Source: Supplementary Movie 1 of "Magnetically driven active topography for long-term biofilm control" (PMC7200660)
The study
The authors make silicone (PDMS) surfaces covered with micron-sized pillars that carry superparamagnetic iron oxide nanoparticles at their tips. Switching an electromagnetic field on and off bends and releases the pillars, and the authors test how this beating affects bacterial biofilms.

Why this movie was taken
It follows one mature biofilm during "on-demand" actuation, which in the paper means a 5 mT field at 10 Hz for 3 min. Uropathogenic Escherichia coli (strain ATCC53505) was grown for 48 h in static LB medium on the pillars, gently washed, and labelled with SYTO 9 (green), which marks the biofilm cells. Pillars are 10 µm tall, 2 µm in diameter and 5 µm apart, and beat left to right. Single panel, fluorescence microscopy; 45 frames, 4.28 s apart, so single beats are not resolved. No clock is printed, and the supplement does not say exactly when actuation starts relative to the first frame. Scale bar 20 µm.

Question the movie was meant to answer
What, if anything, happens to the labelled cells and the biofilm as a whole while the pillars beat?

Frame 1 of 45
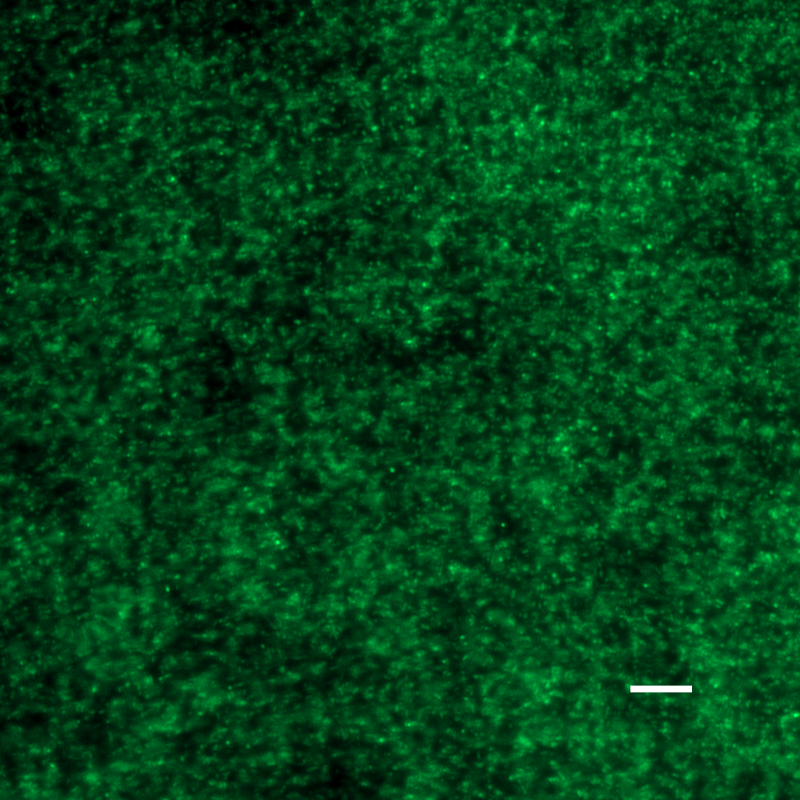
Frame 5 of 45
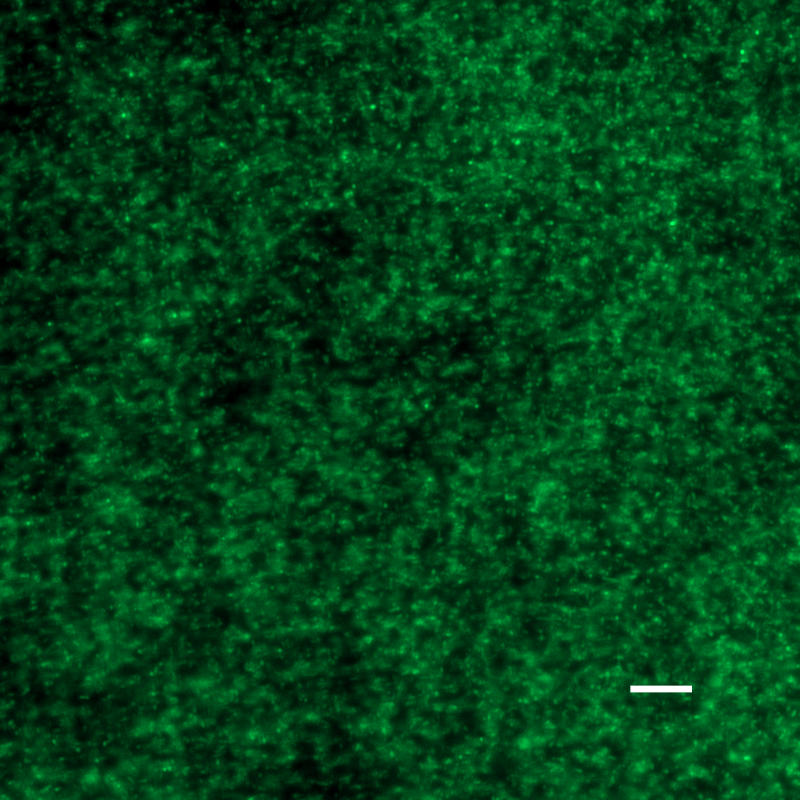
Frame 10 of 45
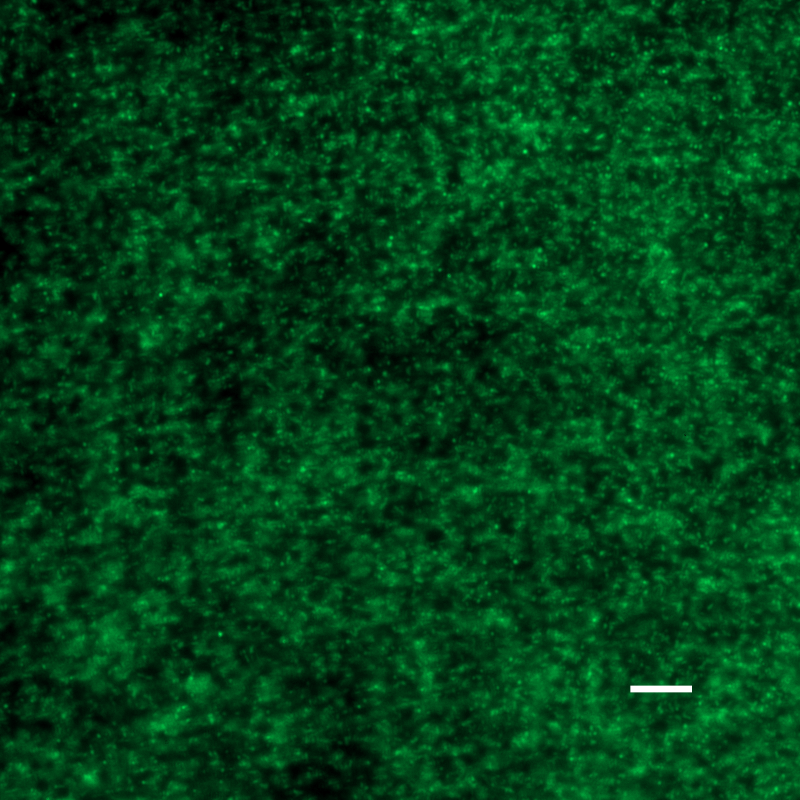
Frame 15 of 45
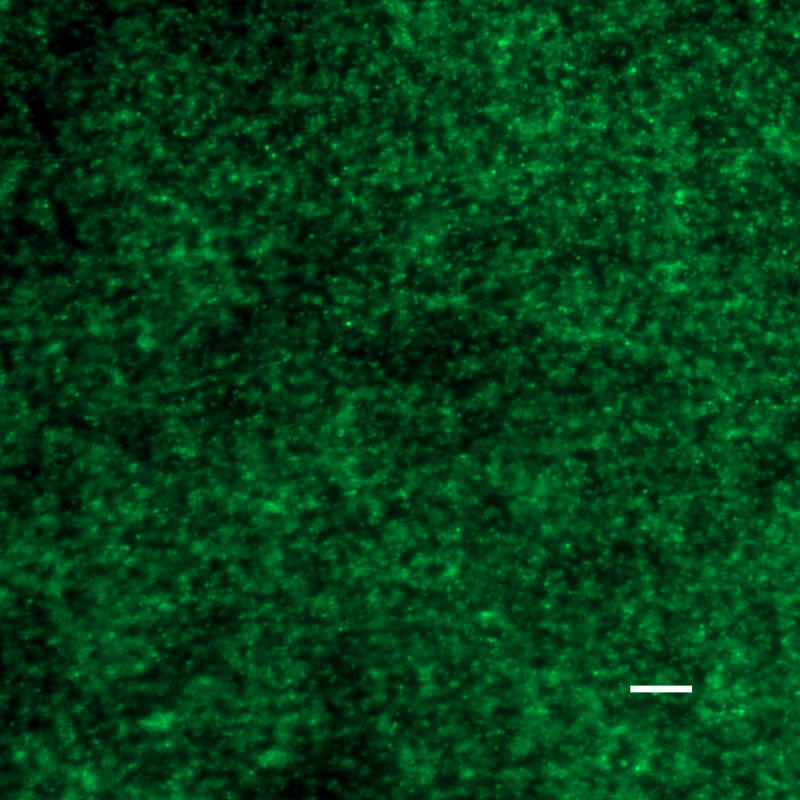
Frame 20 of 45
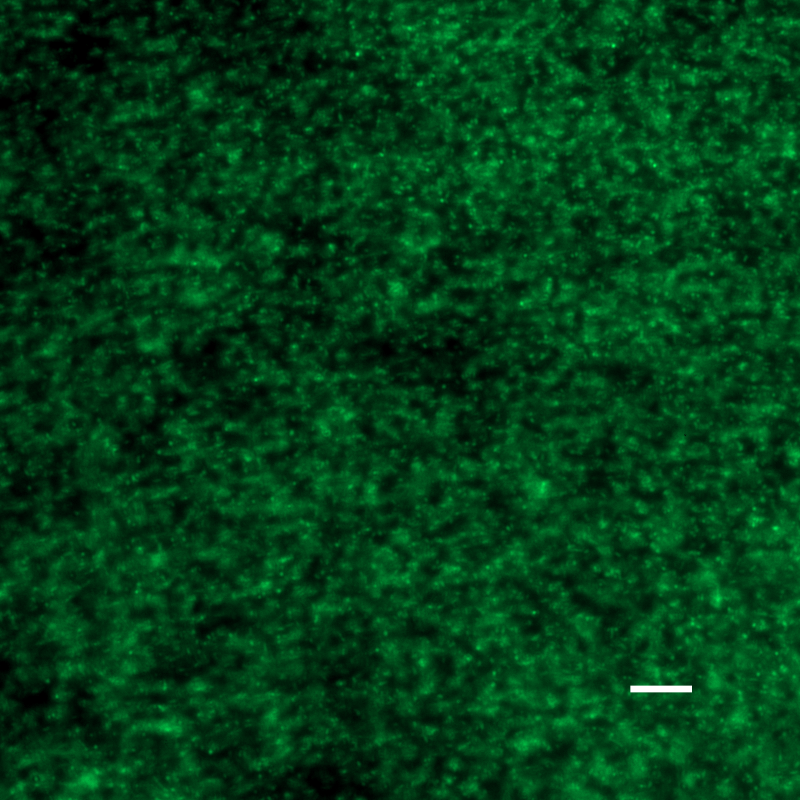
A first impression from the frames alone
Loose bacteria drift along the beating axis past clusters that stay locked to the pillar pattern. Seen and measured in the notes: bacteria cannot be matched between samples 4.28 s apart, yet the fine texture steps rightward by about 0.4 to 0.9 µm in nearly every interval, while patches and the pillar repeat do not follow. Established: Brownian motion and undirected swimming give no common direction. Inference: the film has an anchored fraction and a mobile fraction, so beating may act as a local pump or fluidiser rather than peeling the film. The background predicts an effect on the biofilm but not this split. Slow flow of the medium is an equally good driver, because no unactuated period is identified. The measured step also mixes static and moving texture, so it may understate the cells' true drift.

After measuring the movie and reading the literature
Loose material drifts over an anchored biofilm
In one film of a bacterial biofilm on beating pillars, part of the glowing material slides steadily to the right at about 0.3 micrometres per second while about half of the marked patches stay fixed to the pillars; whether the beating causes the slide was never tested.

What is missing comes first. There is one film and one field, with no field-off, pillar-free or rotated-beat control, and the start of actuation is not marked. The motion can be measured; its cause cannot be settled.

The film shows a mature layer of uropathogenic E. coli on beating micropillars. The first reader saw texture step rightward past fixed patches and suspected that beating pumps loose cells. The pillar array shows in the fluorescence as a 7 µm repeat and gives a reference fixed to the surface; it drifts slightly left, so a rightward signal is not stage drift. Once everything fixed to the pillars is removed, the rest moves right in 44 of 44 intervals, about 0.3 µm/s. The displacement accumulates, appears in 12 of 12 sub-regions and vanishes on shuffling. Synthetic movies return the right speed and show that the raw step is about half the true one.

A second fraction stays. Of 39 bright patches, 29 hold their place against the pillars in the second block and 19 to the end, against 1 of 38 by chance; 3 moved right and 3 left. So anchoring holds for about half of the patches, not for all. Whether single bacteria drift is unresolved: cell-scale texture steps right over one interval but this does not accumulate, and matching is nearly lost after one interval. The clear drift is in features several µm wide. That these are loose or higher-lying material is inference.

On cause, the drift neither starts nor stops in 193 s, the drive is an on/off reciprocal stroke, which should not pump at low Reynolds number, and in the paper's P. aeruginosa movie the main motion is across the beat axis. Against that, the drift lies close to the beat axis and a pillar row. The single 'before actuation' pair in the second movie is ambiguous: the marked spot moves 4.8 px, less than later steps, and the masked image hardly shifts. I withdraw the stronger control I first drew from it. Slow bulk flow leads at about 55%; beating-driven transport stands at about 25%.

The paper reports shedding of individual cells and no peeling in this film. I found no report of the one-way drift in the passages and figures examined. A supplementary figure shows P. aeruginosa biofilm still fluorescing after actuation until washed, so modest loss during this film is no contradiction. Loose material drifting over an attached film is ordinary; a pillar-driven conveyor would be new but is untested. The literature search covered openly licensed papers only.

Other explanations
1. Beating pumps or rectifies (first reader): about 25%. For: direction near the beat axis, uniform in 12 of 12 sub-regions; Movie 2 motion possibly faster after actuation starts. Against: no onset or stop, reciprocal drive, Movie 2 mostly perpendicular.
2. Slow creep of the upper biofilm under actuation, as the authors propose for PAO1: about 12%. For: multi-µm features survive several frames. Against: steady speed, no relaxation over 5 of 5 blocks.
3. Stage drift: under 3%. Pillars move the other way, about 0.015 µm/s.
4. Defocus with tilted light: about 3%. Focus softens, but tracks run tens of µm.
5. Analysis bias: under 2%.
6. Directed swimming: about 2%; cell-scale drift does not accumulate.

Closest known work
Nearest: PMC7200660 (source, opened: passages and figures). Same film, reports shedding of individual cells without whole-film peeling. Left as new: a measured one-way drift in the pillar frame, and a count of patches that stay.
PMC6161502 (opened, passages): magnetic cilia pump liquid by asymmetric strokes and it states that reciprocal motion gives no net flow. Same: magnetic posts, net transport. Differs: no bacteria, asymmetric stroke.
PMC8153534 (opened, passages): substrate shape recovery removes biofilm, mechanism speculative; no drift past an anchored fraction in the passages read.
PMC3304323 and PMC5460265: search listings only, not opened.

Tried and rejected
Stage drift; analysis bias (shuffle a check, synthetic); lattice circularity (harmonics notched out, patches still fixed; chance control). Motion streaks: anisotropy 1.10-1.20, uninformative. Withdrawn: my claim that Movie 2 texture moves 7 px before actuation (drawn circle contaminated it), and my claim that the signal is definitely not single-cell motion (cell drift is unresolved). A check gave no output and was rerun as 21 and 22.

